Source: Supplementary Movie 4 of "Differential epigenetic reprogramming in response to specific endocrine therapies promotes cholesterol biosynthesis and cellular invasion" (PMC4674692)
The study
The authors compare oestrogen-receptor-positive MCF7 human breast cancer cells with sublines derived from them by chronic exposure to different endocrine treatments, and ask whether different drugs lead to different cell behaviour and gene regulation.

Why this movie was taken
It is one of a set of four 3D invasion assays (MCF7, tamoxifen-resistant MCF7T, fulvestrant-resistant MCF7F, and LTED). This one shows LTED cells: MCF7 cells kept long term without oestrogen, used as a model of aromatase inhibitor resistance. Cells were grown in hanging drops for 5 days to form a 3D body ("organoid"), which was moved into a Matrigel drop and monitored over time. Single panel, greyscale, apparently transmitted light; no fluorescent marker is mentioned for this assay. The related measurement compares organoid area on day 2 with day 0, but the movie's frame interval, total duration and scale are not given, and no clock or scale bar is visible in the first and last frames.

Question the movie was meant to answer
How do LTED cells in a 3D body behave when surrounded by Matrigel, and does the size or outline of the body change over time?

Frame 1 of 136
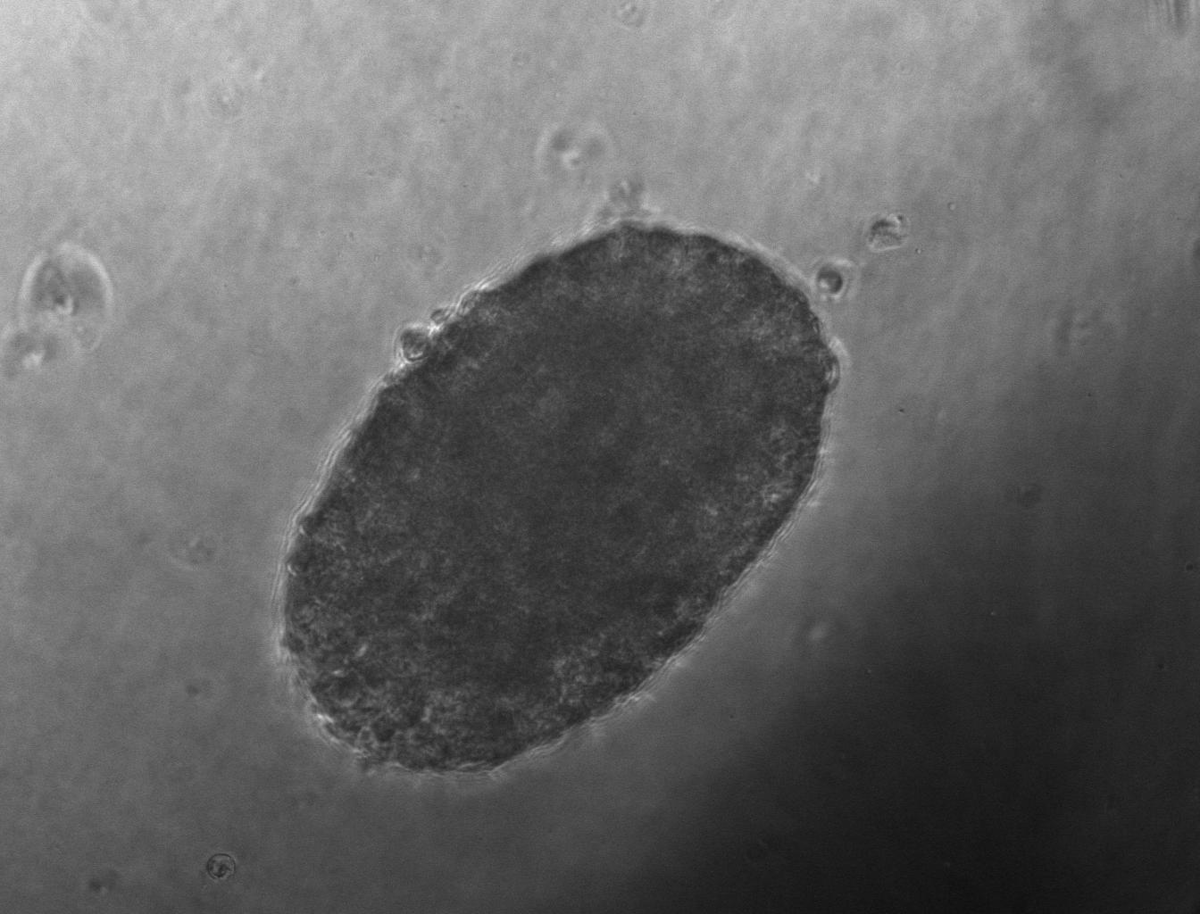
LTED cells are MCF7 luminal breast cancer cells that have adapted to growing without oestrogen. Here, five days in a hanging drop has let thousands of them (my estimate) settle and stick together into one compact body. In MCF7 and related luminal cells, E-cadherin junctions coupled to cortical actomyosin hold and compact such aggregates, and that is probably what holds this one together. The surrounding Matrigel, a laminin- and collagen IV-rich gel, offers integrin ligands but also confines the cells. To spread, they must pull on it, remodel or degrade it, and either loosen their junctions or advance as a cohesive sheet. Growth alone could also enlarge the body, so area by itself will not separate proliferation from invasion.

At the start, cohesion dominates. The body is an ovoid with a smooth, continuous rim, and no protrusions or strands of cells enter the gel, including on the flank shown close up. It is so thick and densely packed that little light passes, leaving individual cells unresolved except near the margin, and core viability cannot be judged. A few rounded cells or fragments touch the rim or lie apart in the gel; they were probably shed during transfer, since invasion has had no time to produce them.

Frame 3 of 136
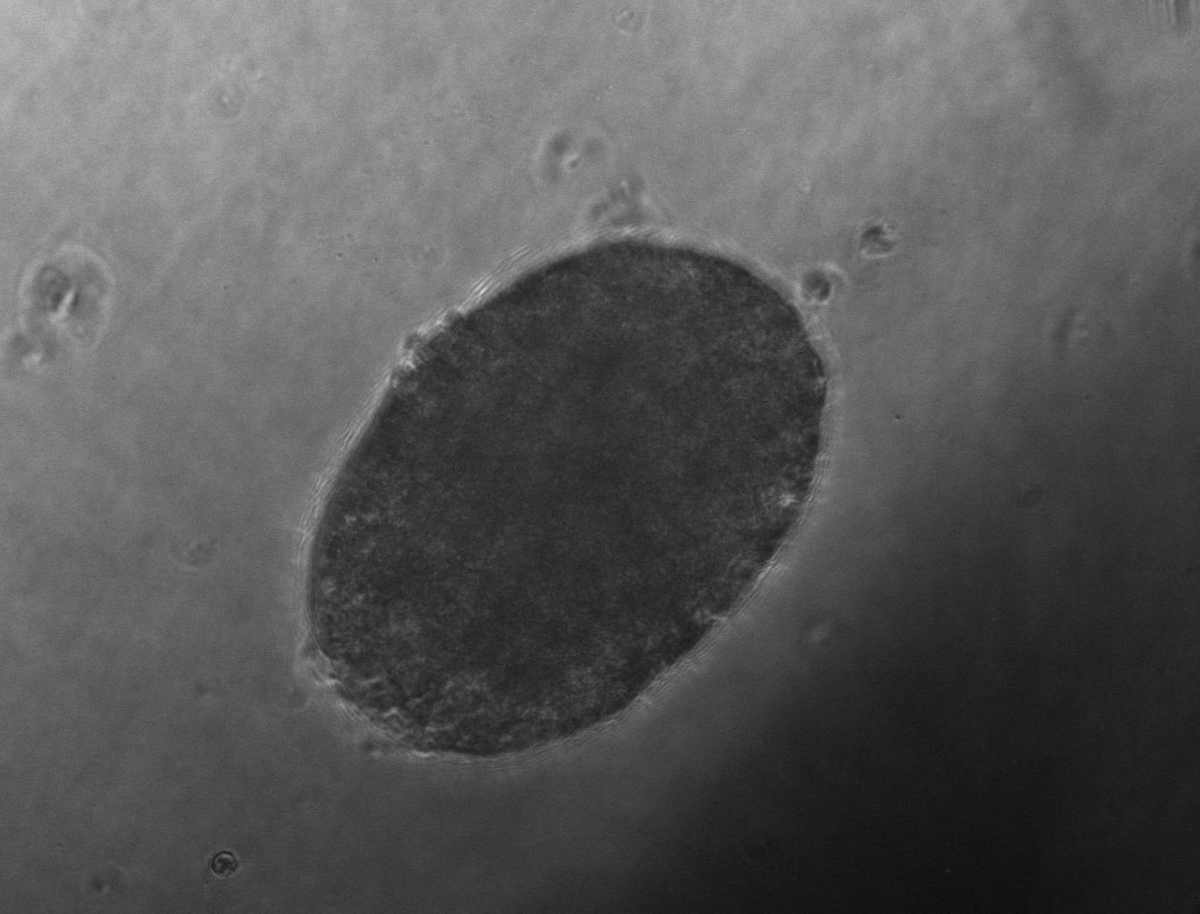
The cell body is tightening rather than spreading: its outline has drawn in over both frame steps, mostly along the long axis, leaving a slightly smaller, rounder ovoid with a smoother margin. Shortening of the long axis while cohesion holds is what surface tension would produce, probably from cortical actomyosin pulling through cell-cell junctions now that the body is no longer shaped by the hanging drop.

Two loose cells beside the upper flank shifted a little toward the body, while more distant ones barely moved, so the surface is probably attached to the nearby Matrigel and dragging it inward. That argues against a pure focus effect, although slight settling or tilting of the ovoid could add to the apparent shrinkage. The rounded cells on the opposite flank now look less distinct from the rim; they may be merging with it or just going out of focus. No cells have entered the gel.

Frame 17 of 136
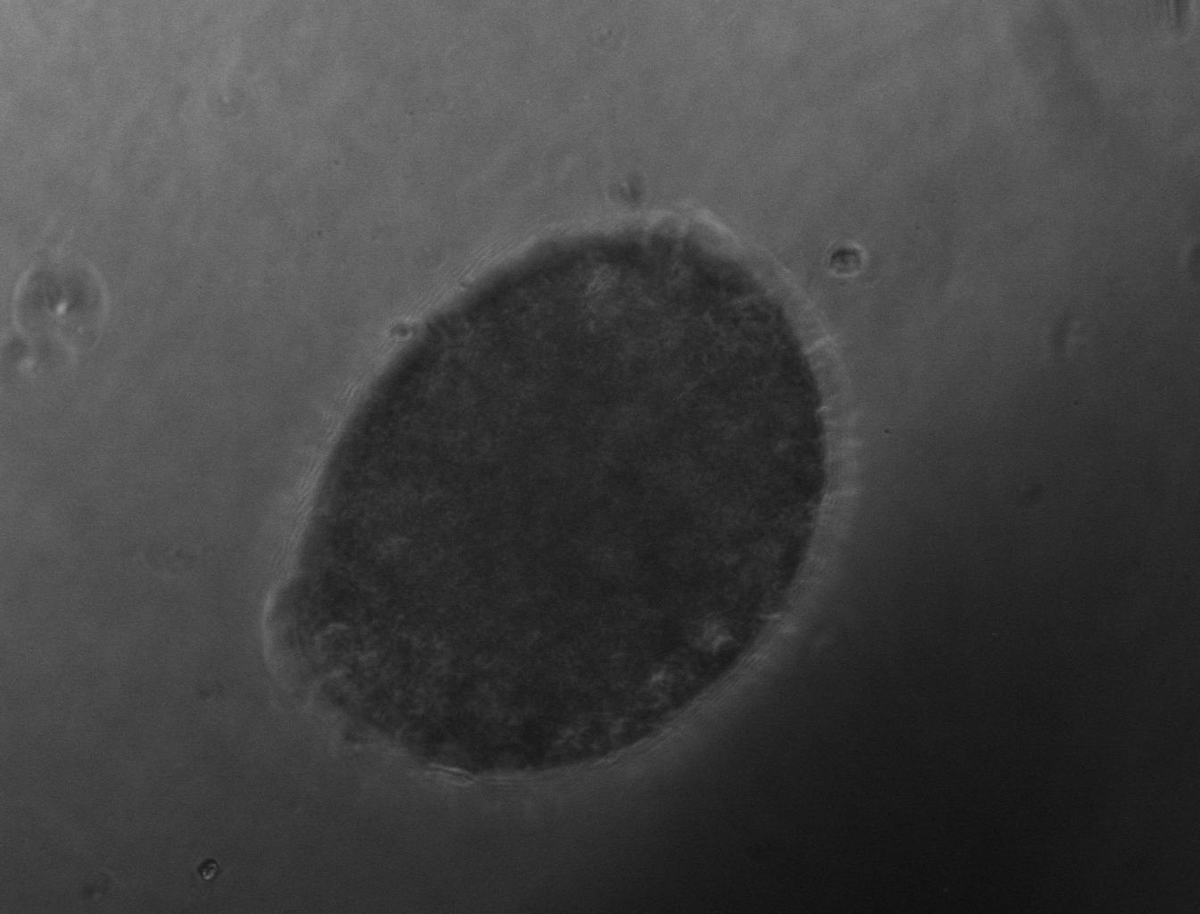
The LTED body is switching from compaction to outward movement. It first kept rounding up, but the margin then stopped drawing in and reversed, so the early shrinkage was only transient. By the current frame a smooth, rounded lobe bulges from one end of the former long axis. The lobe passes more light than the core, so it is probably only a few cell layers thick, and its unbroken edge suggests cohesive advance, with junctions kept, rather than single-cell escape. Local softening of the gel, fluid pressure or proliferation could also push it out.

Fine radial striations now fringe the opposite flank; they may be thin protrusions gripping the Matrigel or gel drawn into lines by traction, though softer focus at the rim prevents a choice. A nearby loose cell keeps moving toward the body, beyond the slight general drift, which supports continued pulling on the gel even as the lobe expands. The loose cell closest to the rim is no longer distinct, perhaps incorporated. No cells have visibly detached into the gel.

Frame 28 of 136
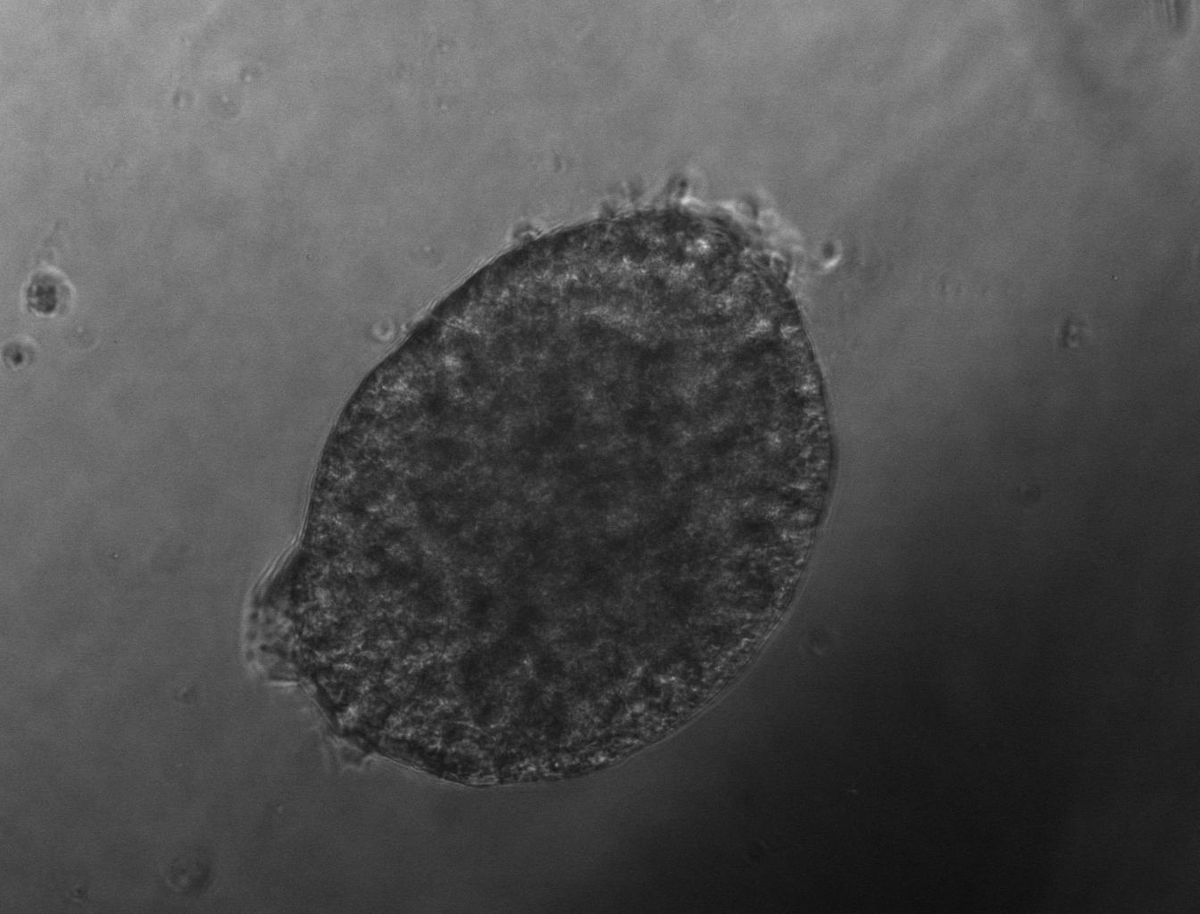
LTED cells are now pushing outward from a few sites while most of the surface stays under smooth, cohesive tension. The earlier lobe keeps creeping into the Matrigel, and its edge has become more irregular. A small second bump has formed beside it. Near the opposite end of the long axis, a ragged, translucent fringe has grown out toward the nearby loose cell, which has itself shifted slightly toward the body. Mutual approach fits cells that grip the gel and pull on it as they advance, although the loose cell could also be migrating.

The fringe still connects to the body, so this looks more like collective outgrowth than escape. Local junction loosening or gel degradation could set where it starts; proliferation alone would probably expand the margin more evenly. The rounded cells along the nearby rim may be shed, attached or emerging.

The radial striations I noted on the flank vanished abruptly when the focus changed, leaving a smooth edge, so they are weak evidence for protrusions or traction.

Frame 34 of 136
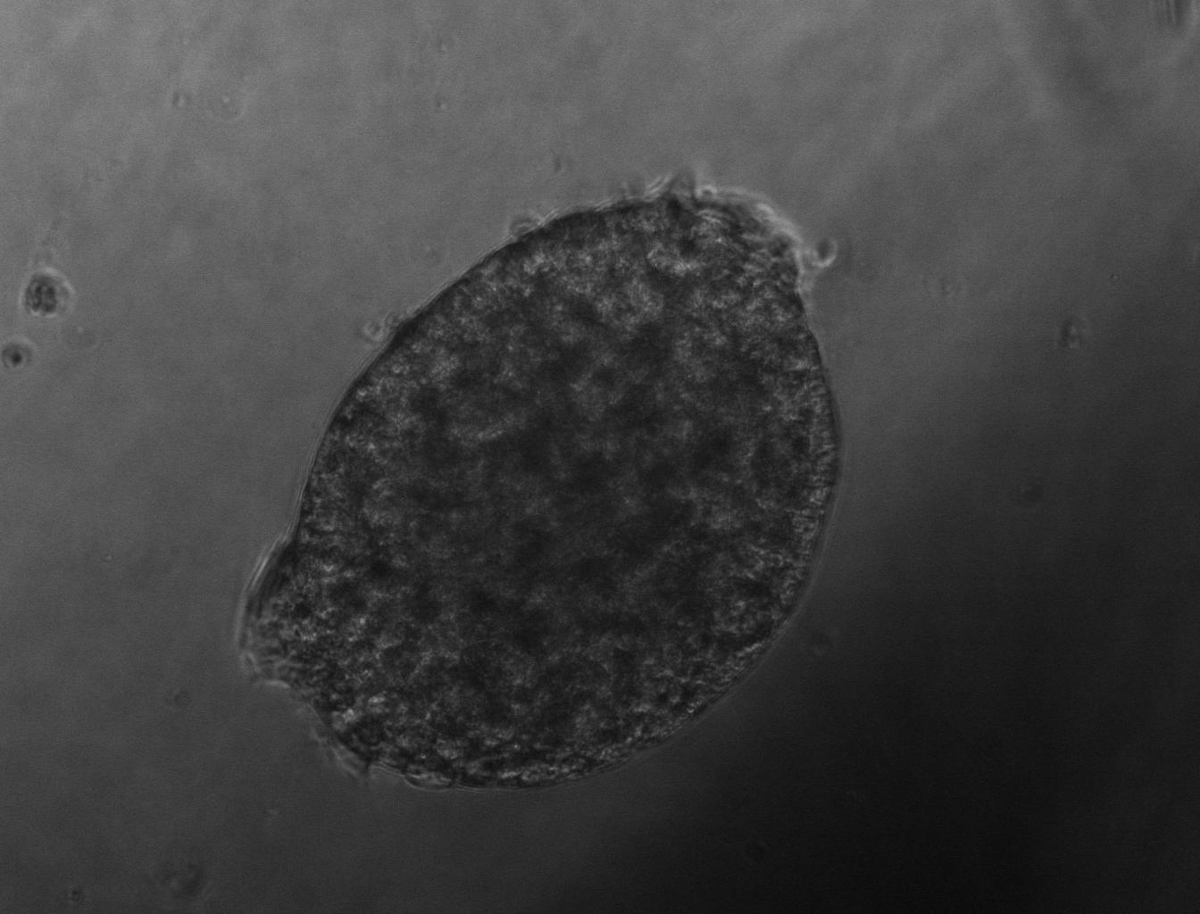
The LTED cells are consolidating their outgrowths, and the bulk of the body seems to be moving in behind the leading edges. The older lobe reaches only slightly further into the Matrigel, but the translucent strip that set it apart from the core has steadily become dense and granular, so the lobe now looks continuous with the body. The body is also thickening behind the ragged fringe at the other end, leaving a shoulder on the adjoining flank and lengthening the long axis again.

Cells probably flow into gaps opened in the gel while their junctions hold, as in collective invasion. Proliferation could add to this, and a change of focus could exaggerate the filling.

The rounded cells near the fringe now stand out less as the margin advances around them, so some may be joining it. The nearest loose cell has barely moved while the fringe has almost met it, so mutual approach is not evident here. No cells visibly break away.

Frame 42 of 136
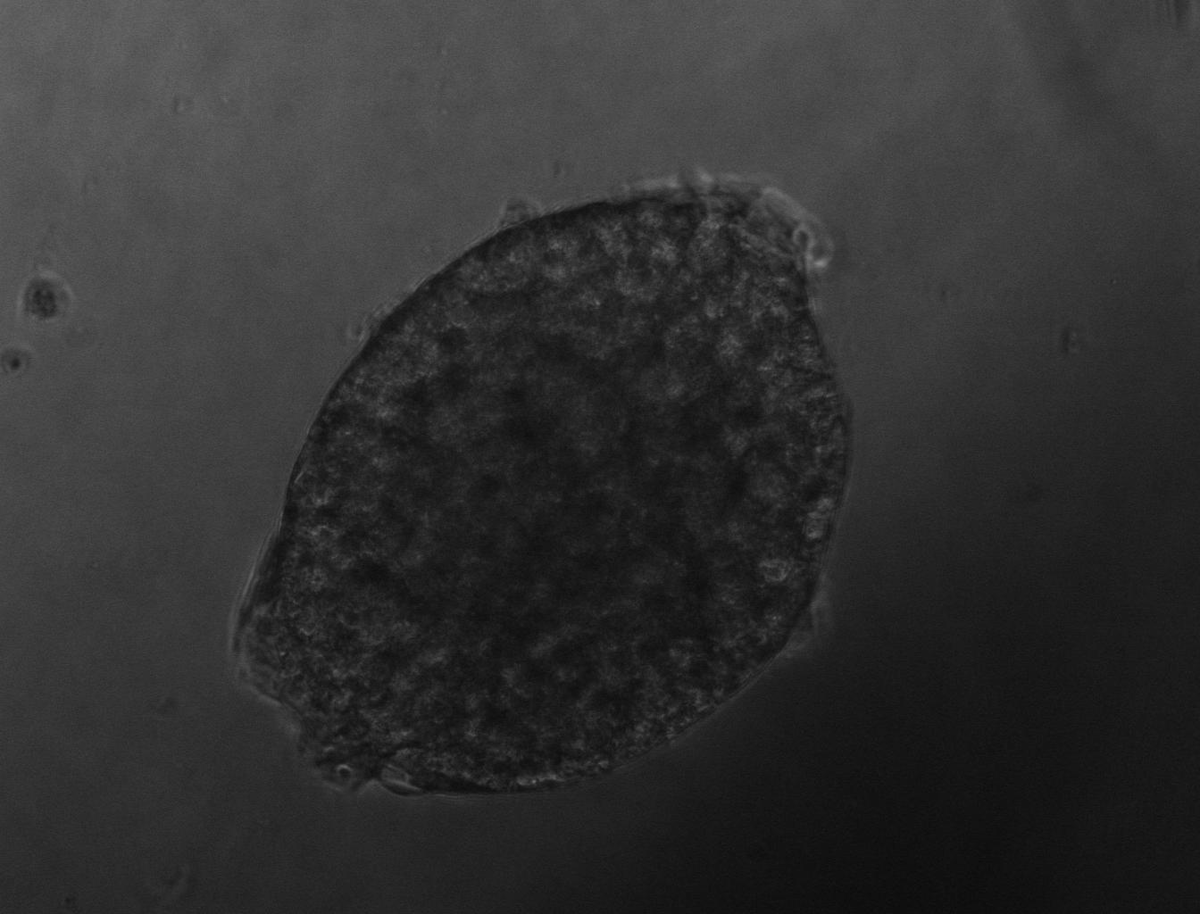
The LTED cells are now advancing at a third site, while the body as a whole broadens. On a flank that had stayed smooth, the margin moves out toward a faint loose cell, and a small translucent protrusion then appears late in the interval and merges with it. The fringe has likewise reached the loose cell at its tip, which barely moved, so here the body did most of the approaching. Both contacts may reflect adhesion between cells, or outgrowth simply running into neighbours; two cases cannot show attraction.

The flanks have also edged outward, and the notch beside the older lobe has partly filled in. That broader expansion fits proliferation or cell flow from the core better than leading-edge invasion alone, though flattening of the body could contribute. The second bump has grown more irregular, with rounded cells at its edge that may be loosening or newly in focus. None visibly separates, so outgrowth still looks cohesive.

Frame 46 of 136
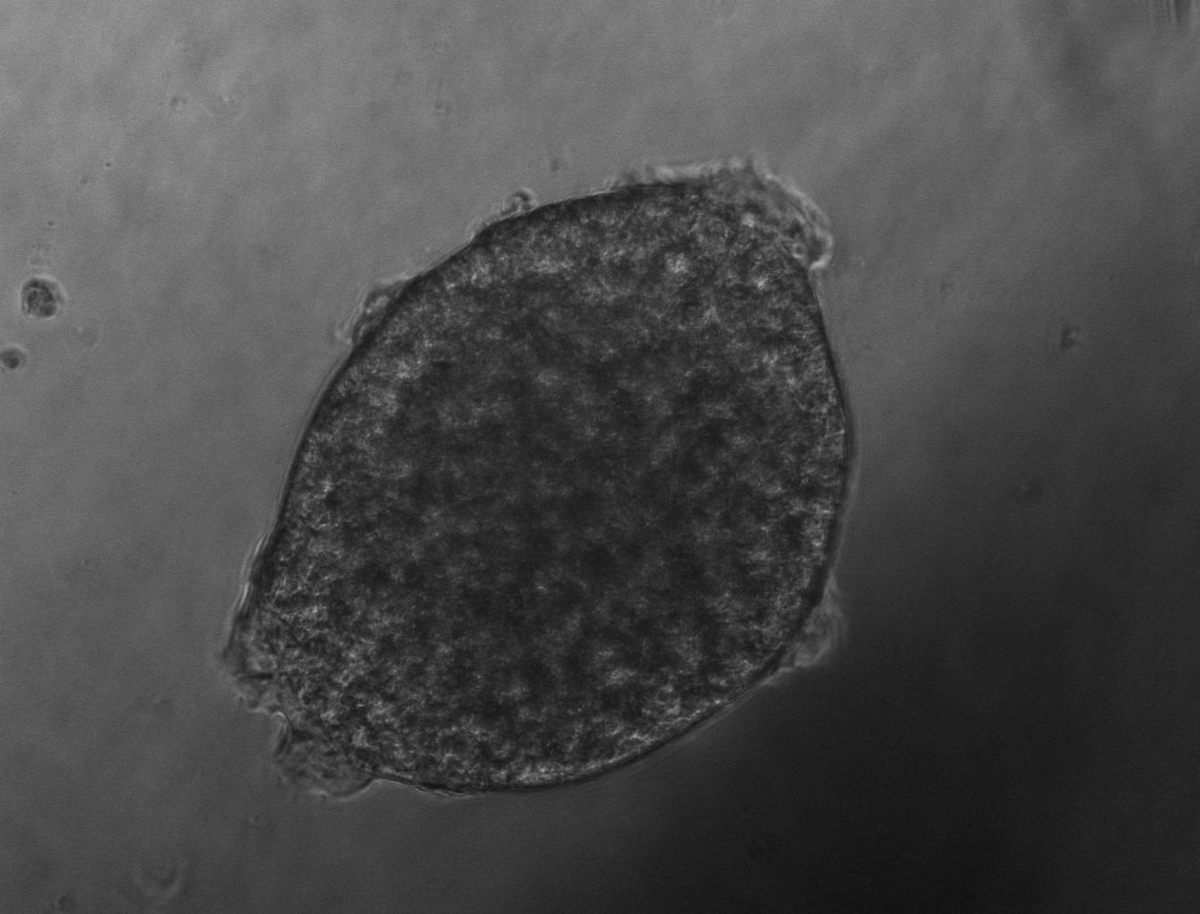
LTED cells are multiplying their outgrowth sites, and the body gains area faster than before: its outline grows by about 6% in these four frames, against about 8% in the previous eight. On the long flank facing the distant loose cells, a couple of small rounded profiles at the rim give way to a thin, translucent patch that lengthens along the surface. A rounded cell further along the rim gains a flattened, spreading base. The protrusion at the third site widens, and the second bump pushes out as a thin, irregular lobe.

These patches stay attached and lie outside a still smooth, dense rim. That suggests surface cells are spreading or crawling out as thin groups, probably by integrin adhesion and actin-driven protrusion. The smooth flanks also keep edging outward, a little more slowly than before, so core flow or proliferation probably still adds to the outgrowths. Sharper focus late in the interval exaggerates their detail, but the flank patch was already growing beforehand.

The distant loose cells stay almost still, so there is no sign of far-reaching gel traction now. No cells visibly detach.

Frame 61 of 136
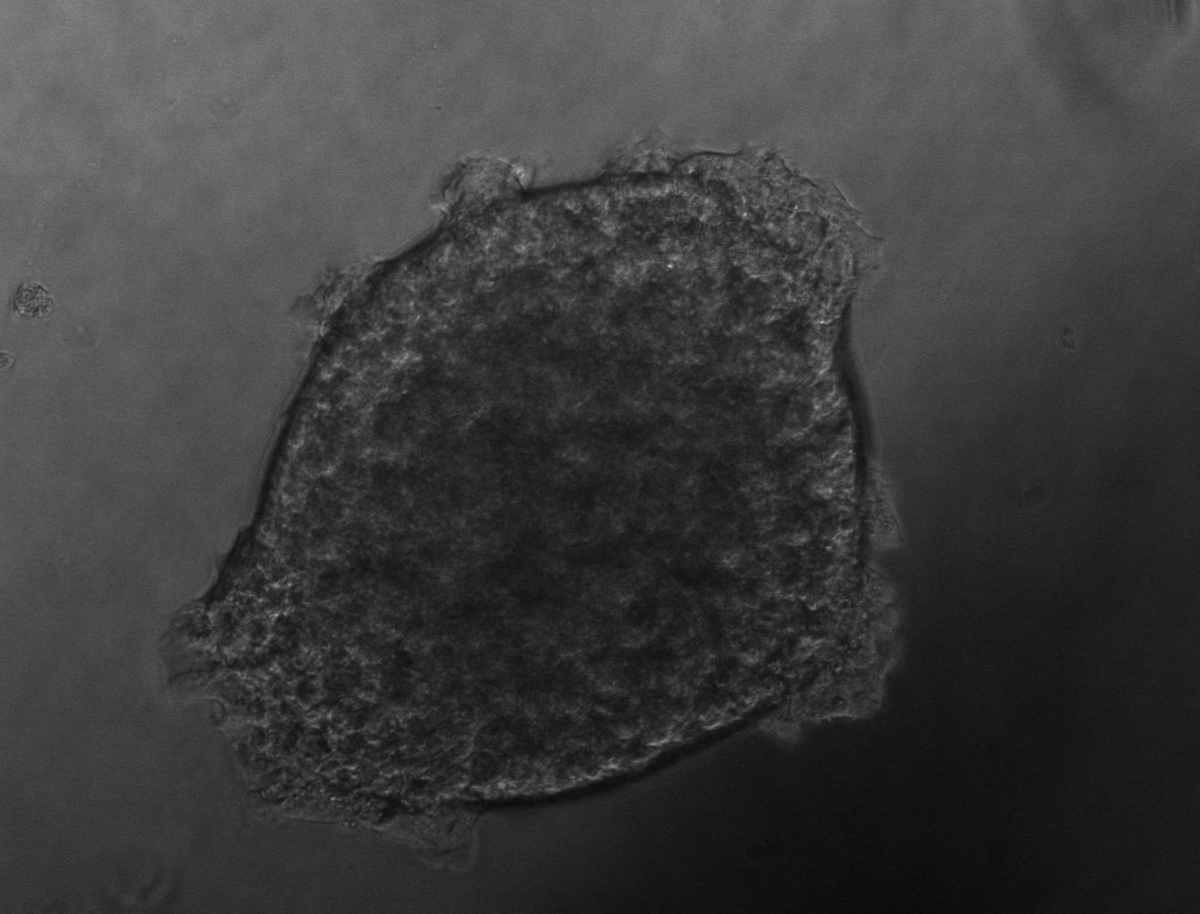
The LTED cells are moving from scattered small outgrowths to broad collective invasion, and the ovoid becomes angular because the outgrowths advance much faster than the flanks between them. Around the older lobe the second bump and the notch have merged into one ragged front, and dense, granular tissue fills in behind it. The same filling follows the fringe and the third site, which widens into a thin sheet, with a new patch appearing on the flank above it. The rounded rim cell's spreading base becomes a dome, so surface cells seem to seed new sites.

Between sites the rim stays smooth and straightens, probably because actomyosin tension is carried between anchored outgrowths. Leaders would grip or degrade the gel while followers stay joined; proliferation may add volume.

Outlying cells and specks beyond the older lobe and the long flank beside it shift away from the body by about 2% of its starting length, while those beyond the opposite flank stay almost in place. The advancing side is therefore probably pushing gel ahead of it rather than pulling it in, and drift of the whole field cannot explain a one-sided shift. The sheets could also be spreading on a nearby surface. No cells visibly detach.

